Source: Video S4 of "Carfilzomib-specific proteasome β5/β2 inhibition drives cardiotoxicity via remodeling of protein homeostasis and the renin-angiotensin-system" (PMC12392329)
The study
The authors expose cardiomyocytes to proteasome inhibitors used against multiple myeloma, bortezomib or carfilzomib, and compare what each does to contraction.

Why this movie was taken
It belongs to a set of before/after recordings of DMSO, bortezomib and carfilzomib cultures. It shows a spontaneously beating monolayer of cardiomyocytes isolated from 1 to 3-day-old BALB/c mouse pups, 3-4 days after isolation, either after 1 h in bortezomib (300 nM) or before carfilzomib. Single panel, grey transmitted-light image with no fluorescent marker. Red marks are motion vectors computed by automated image analysis, used to extract contraction and relaxation velocities. Original recordings were 10 s at 60 frames per second; playback speed of this file is not stated. About half of the frames are duplicates. No clock or scale bar.

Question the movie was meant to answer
Where, when and how strongly does the monolayer move during spontaneous beating under this condition?

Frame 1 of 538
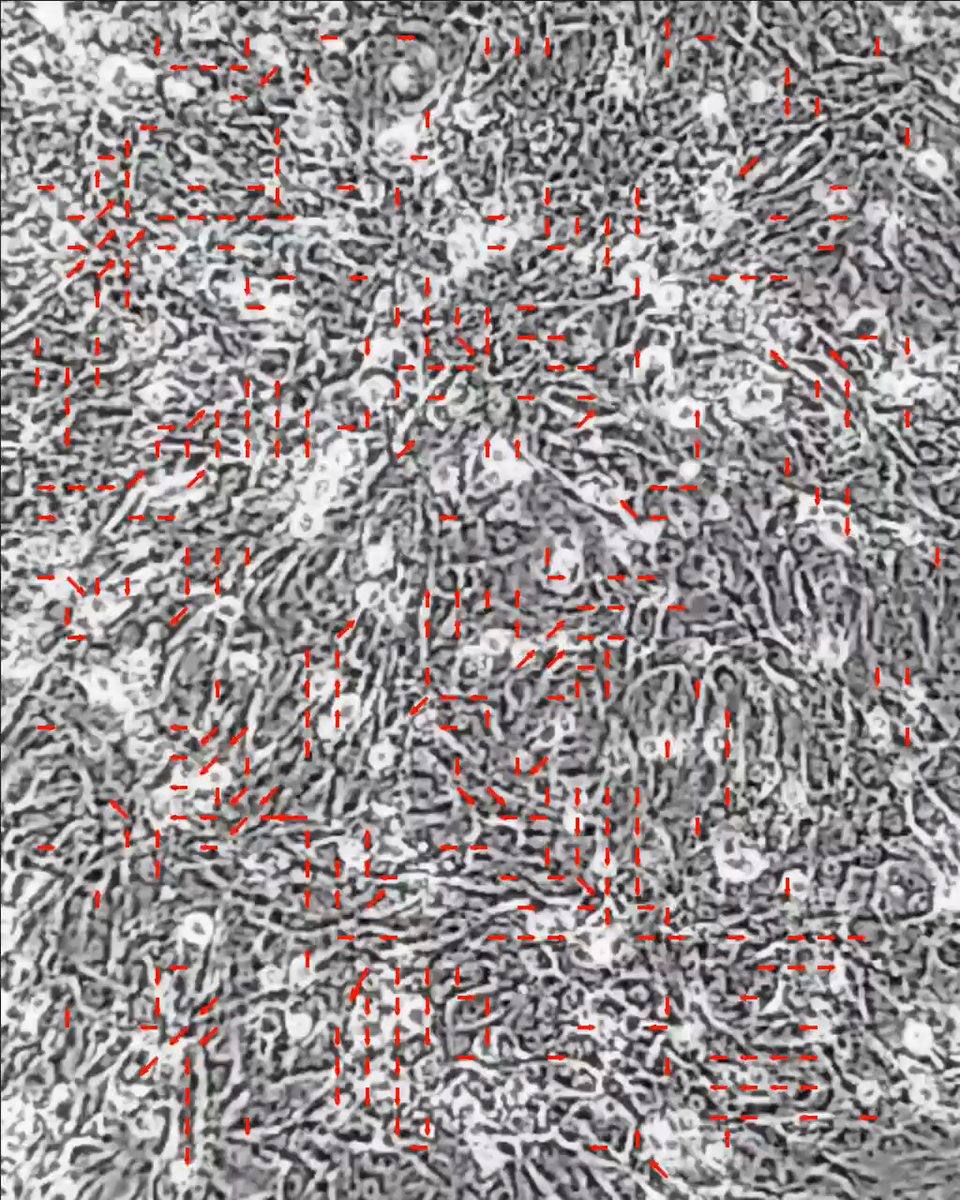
This is a confluent sheet of neonatal mouse heart cells that beats without outside pacing. In such cultures, spontaneously depolarizing cells fire action potentials that spread through gap junctions; calcium enters through L-type channels, triggers release from the sarcoplasmic reticulum and lets myosin pull on actin, and calcium reuptake by SERCA then permits relaxation. Because neighbours are joined by adherens junctions and desmosomes, each shortening cell also drags passive ones, probably including some fibroblasts that this unlabelled image cannot identify. The proteasome clears damaged and short-lived proteins, and the experiment asks whether blocking it alters contraction and relaxation; whether this culture has had an hour of bortezomib or is an untreated control is unsettled.

The sheet is intact, with elongated cells aligned in swirling bundles and scattered phase-bright round cells, probably loosely attached, dying or dividing. It is already moving slightly: short vectors form patches whose neighbours agree, while other patches point elsewhere, as expected when locally oriented cells pull against a continuous sheet. Large areas carry no vectors, so motion there is below detection. The vectors' few fixed directions suggest displacements near the tracking limit, and one frame cannot distinguish early contraction, late relaxation or residual noise.

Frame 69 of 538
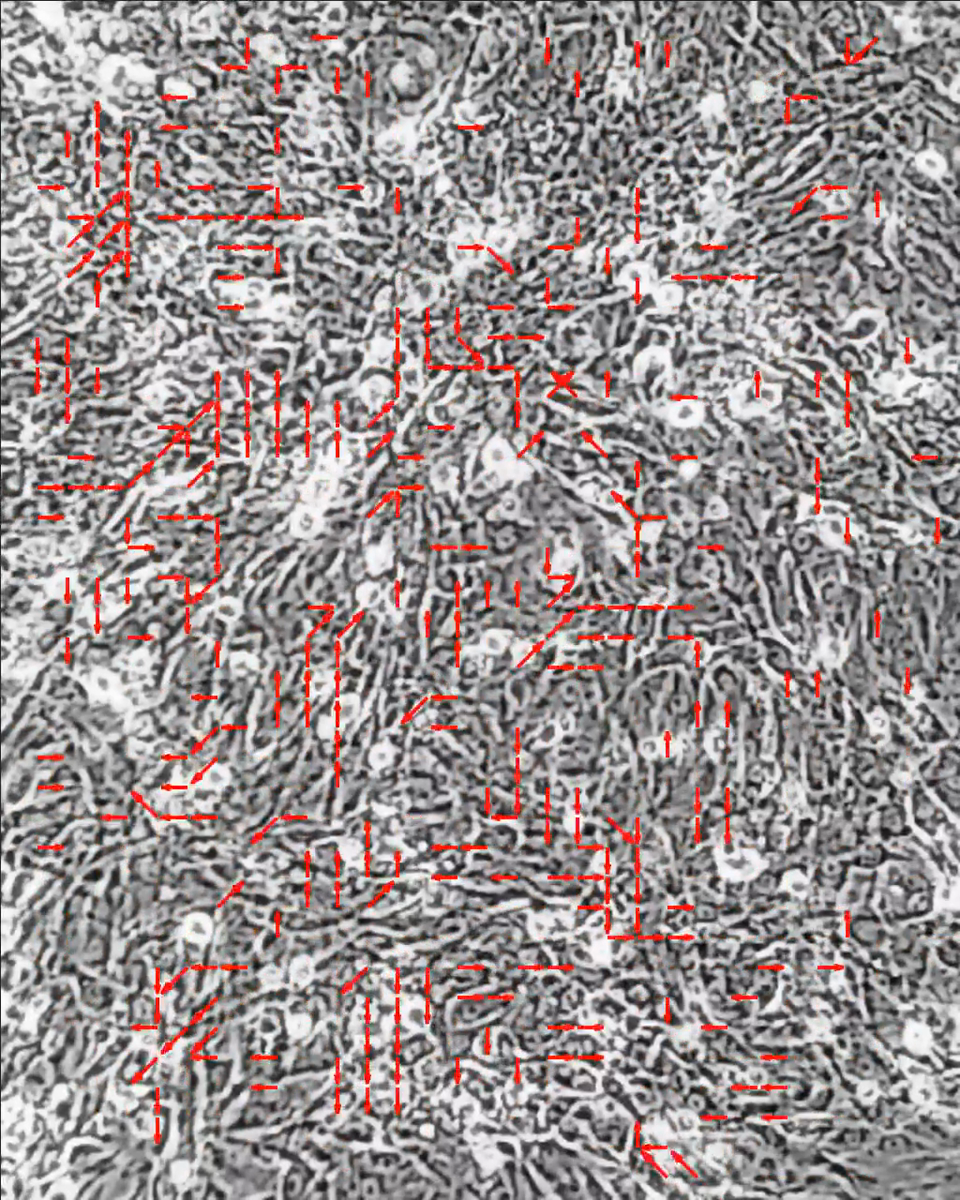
The monolayer is beating as a unit: coupled cells across the field move together, fall almost still, then move again. Four contractions pass in this interval, about 17 frames apart. The vector patches of the first frame return after each one in nearly the same places and directions, including now, so that frame caught a real phase of the beat rather than residual noise.

In each beat the tissue leaves its resting position within about four frames, with the dense patch in the lower monolayer moving upward, and drifts back more slowly in the opposite direction. This pairing fits shortening driven by calcium release, then recoil as calcium is cleared and stretched neighbours spring back. The present downward motion of the lower patch, two frames after peak displacement, is therefore early relaxation.

The nearly synchronous pauses imply effective electrical coupling. The repeated local directions probably reflect fixed cell alignment and adhesion, and round cells return to place without lasting drift. None of this identifies the drug condition.

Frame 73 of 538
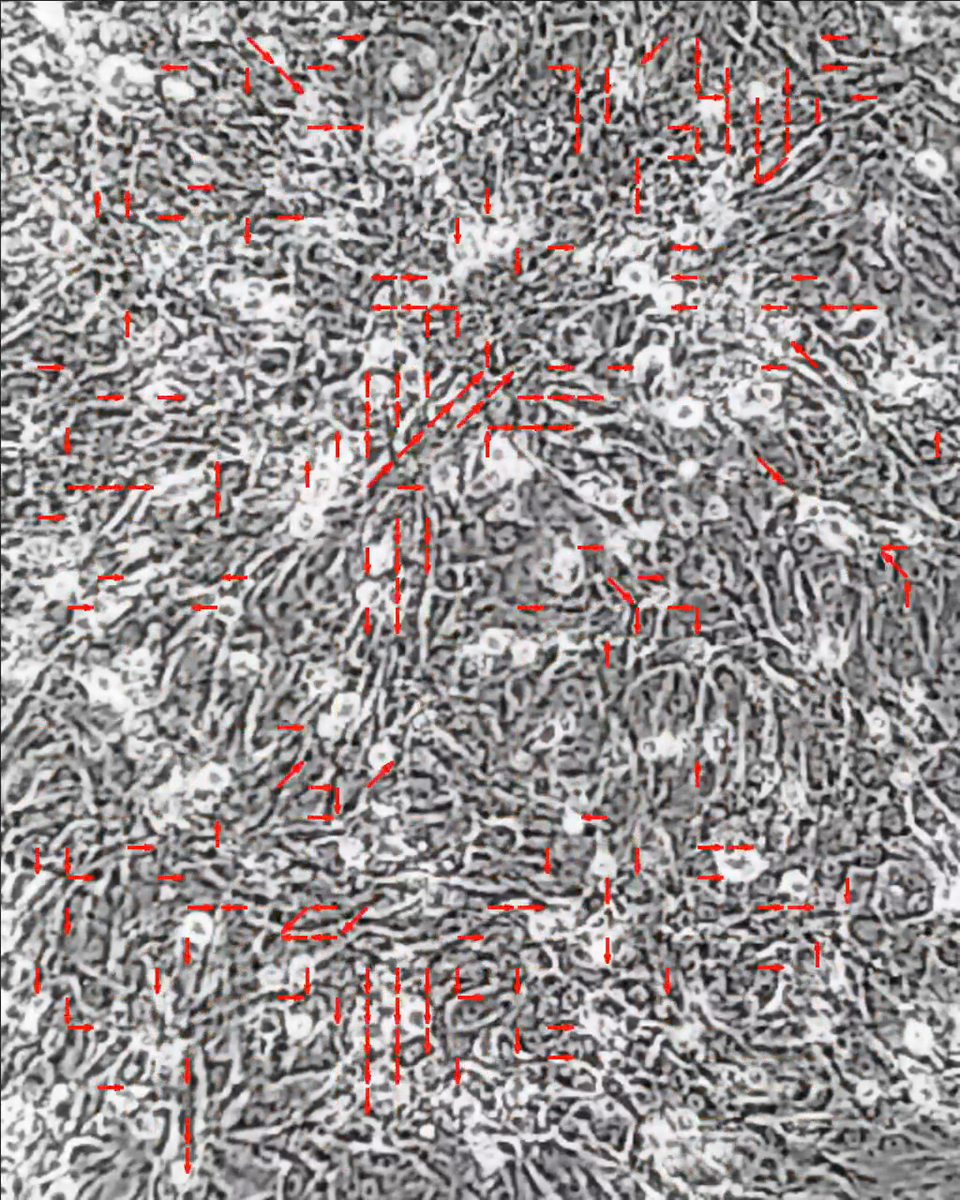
The current relaxation is dying away across much of the sheet, but not everywhere at once. Cells in the central and lower-middle monolayer have lost most of their vectors, while the dense lower patch keeps moving in its earlier direction. The oblique bundle just above the centre has become more consistently mobile along its long axis, and cells directly below it have turned from upward to downward motion. A cluster near the upper-right edge also becomes more active late.

Coupling can start a beat almost together while local force, stiffness and adhesion make mechanical motion end at different times. The tissue's displacement from rest more than halves over these four frames, as expected when myosin force falls while calcium is cleared. Cells below the bundle are still being carried upward when most of the sheet is already returning, so they are probably pulled by neighbours and recoil only when that tension drops. The tissue pattern itself is unchanged.

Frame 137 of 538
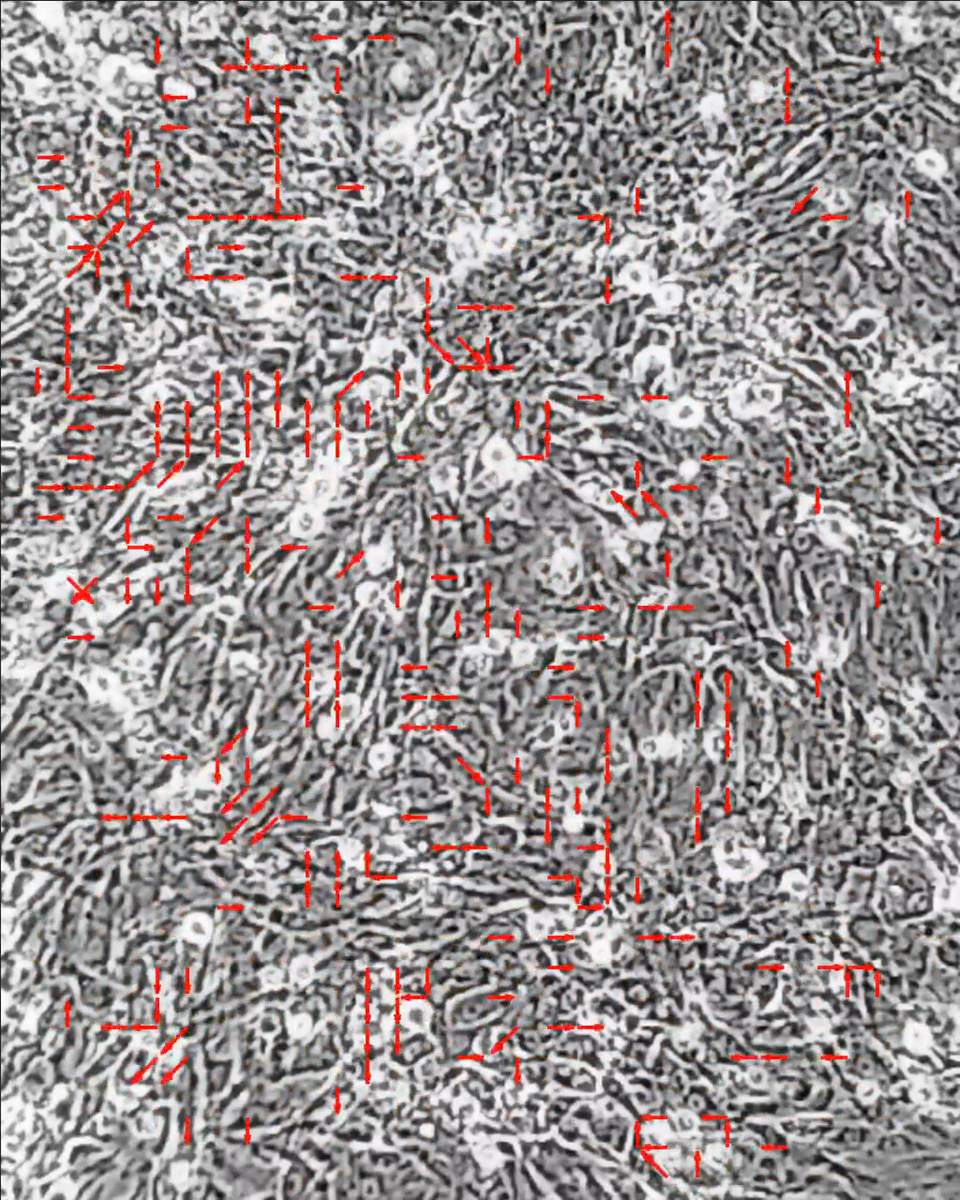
The monolayer finishes the fading relaxation and then beats four more times, coming almost to rest before each contraction. Regional lags in force decay therefore still end in a shared mechanical pause, which supports electrical coupling. In every beat the dense lower patch moves up in contraction and down in relaxation, and now, just past the fourth peak, it starts down again. This fits calcium-driven shortening alternating with recoil as myosin releases and stretched neighbours pull back.

The current stroke shares the lower patch's direction with the previous frame but not its distribution. Cells on the left move more, while the oblique central bundle and upper-right cluster have quietened. This is an earlier moment of relaxation, with local stiffness and anchorage probably setting when each region moves.

The long quiet phase is diastole, with the tissue at its resting position; the short pause just before the present motion is the turnaround at peak shortening. Beats fall about 17 frames apart. That gives no rate in seconds without the playback speed, and no drug effect without the paired recording.

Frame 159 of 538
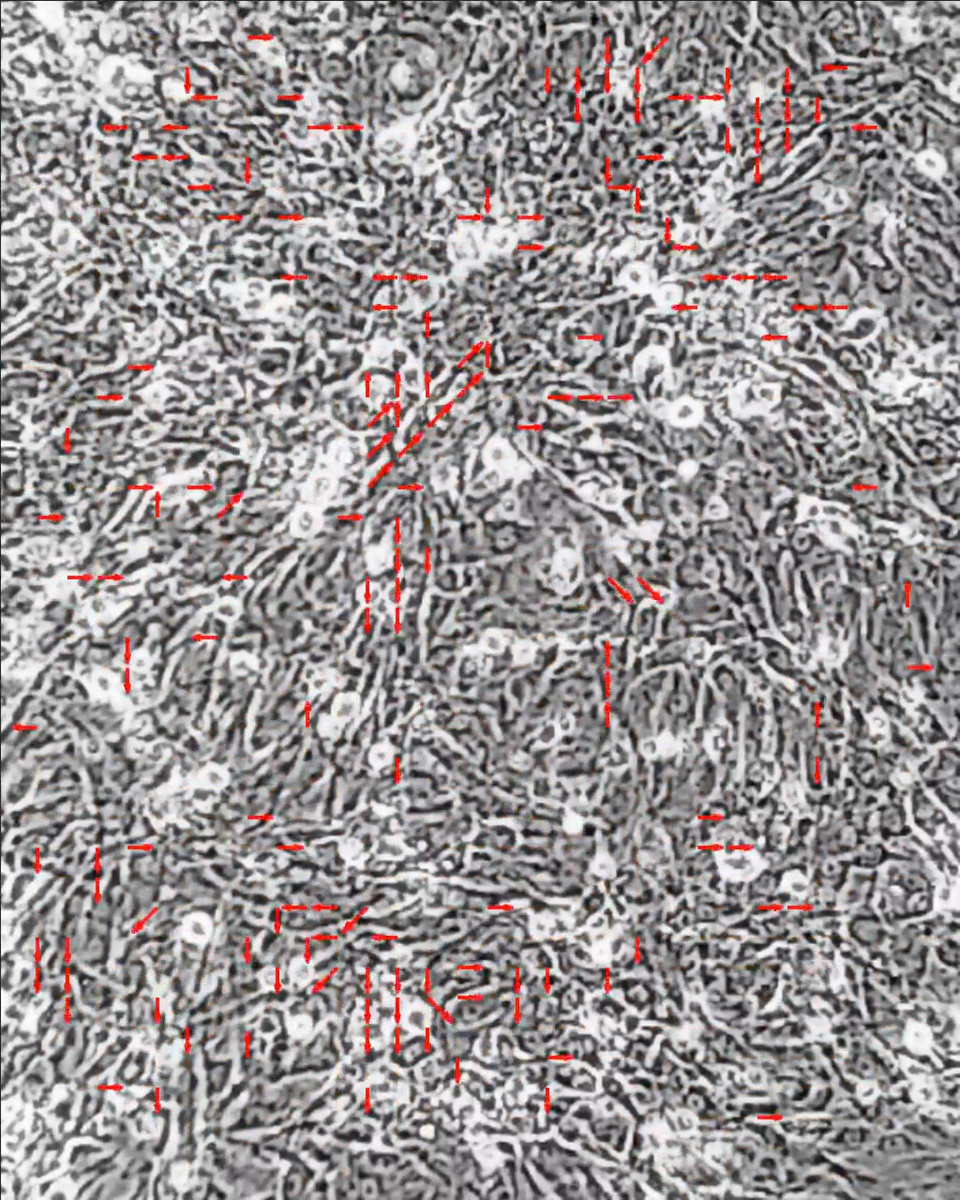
The monolayer runs through one full beat and reaches a late stage of the next relaxation, and the consecutive frames show the order clearly. After the stroke in the previous frame fades, the sheet falls almost completely still. A brief movement then involves nearly every region, with the lower patch moving upward. After a less complete pause, the patch moves down again and the left-hand cells move as before. Now only the tail remains: the oblique central bundle slides along its axis while the lower patch still moves downward.

The brief, widespread stroke after deep rest takes about four frames, as expected for synchronous calcium release and shortening. The unevenly fading return takes six or more, as expected for SERCA-driven calcium removal and elastic recoil. The incomplete pause is peak shortening and the quiet one is diastole.

Both relaxation stages recur at their earlier positions in the beat, which suggests a regular rhythm. Without the paired recording, none of this reveals a drug effect.

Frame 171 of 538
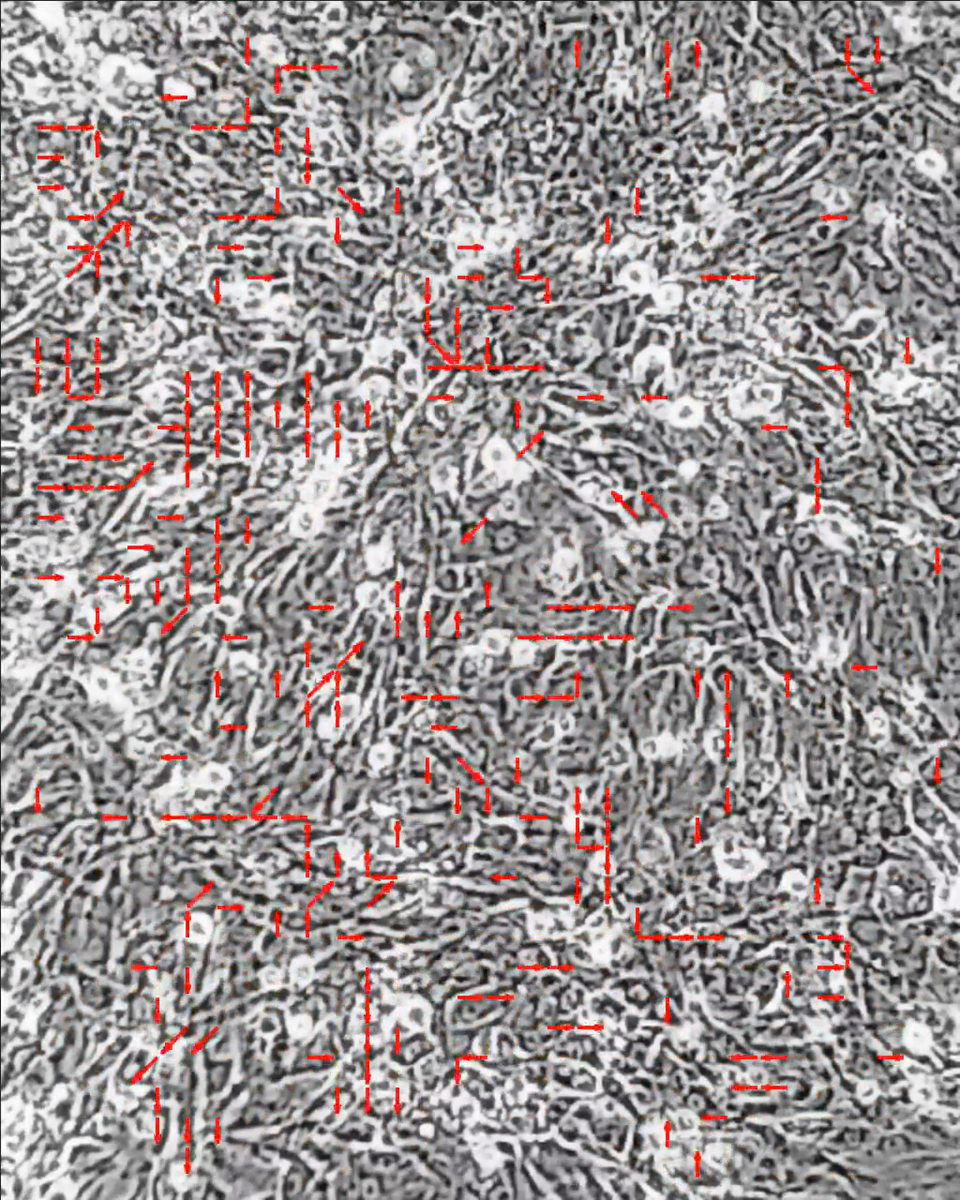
The monolayer contracts and is now early in relaxation. After the last recoil dies away, the sheet rests; then the dense lower patch starts moving upward together with groups at the upper-left margin and left edge, while nearly everything else is still. The left and central sheet follows in the next frame and the right side about a frame after that, with the strongest displacement in the lower patch, before motion weakens to a brief pause. Cells there and in the lower centre now largely retrace their paths: upward and leftward shifts turn downward and rightward, and the left-hand cells move again.

Rapid recruitment fits an action potential spreading through gap junctions and releasing calcium almost together; the reversal fits calcium reuptake and elastic recoil. The left edge is genuinely ahead, reaching half its displacement about half a frame before the sheet as a whole. The lower patch, with the largest excursion, reaches its half-way point with the average, so its early appearance probably means it crosses the detection threshold first. Contraction displaced the tissue about twice as fast as recoil returns it.

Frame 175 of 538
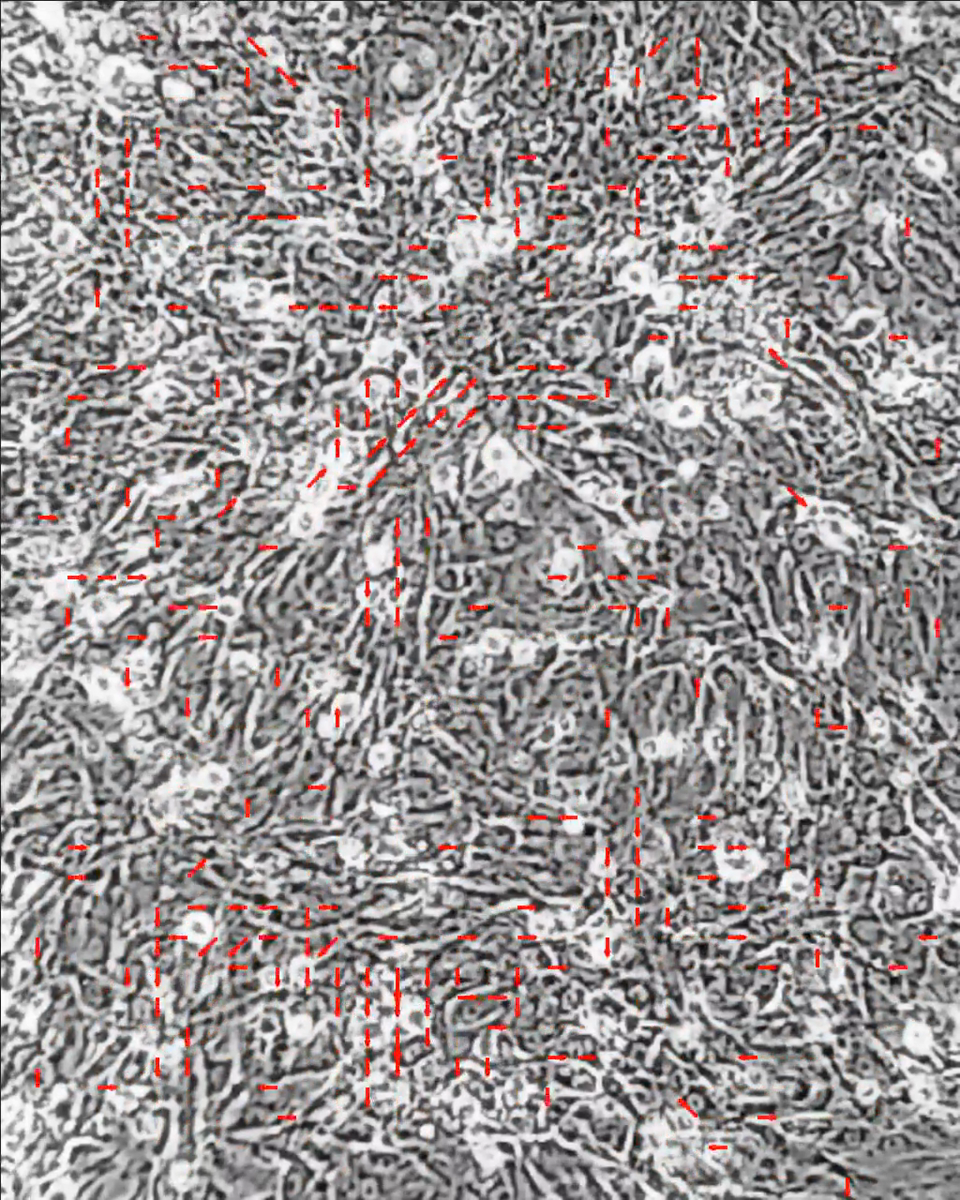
The monolayer moves from early into late relaxation, and the remaining motion is handed between regions rather than fading everywhere together. The left-hand cells, among the first to recoil, fall nearly quiet, and much of the central monolayer goes still. The dense lower patch keeps travelling downward and recruits adjacent cells. The oblique bundle above the centre starts sliding along its long axis, cells just below it turn from upward to downward motion, and the upper-right cluster briefly becomes active.

This order closely repeats the relaxation around frame 73. Left-hand cells are half relaxed more than a frame before the lower patch, and the oblique bundle and the cells below it one to two frames after it. A repeatable sequence points to fixed tissue mechanics: as myosin force falls in one region, still-tensed or stretched neighbours probably draw their shared junctions back. Slower calcium clearance in the late-moving cells could give the same lag, and motion alone cannot separate the two.

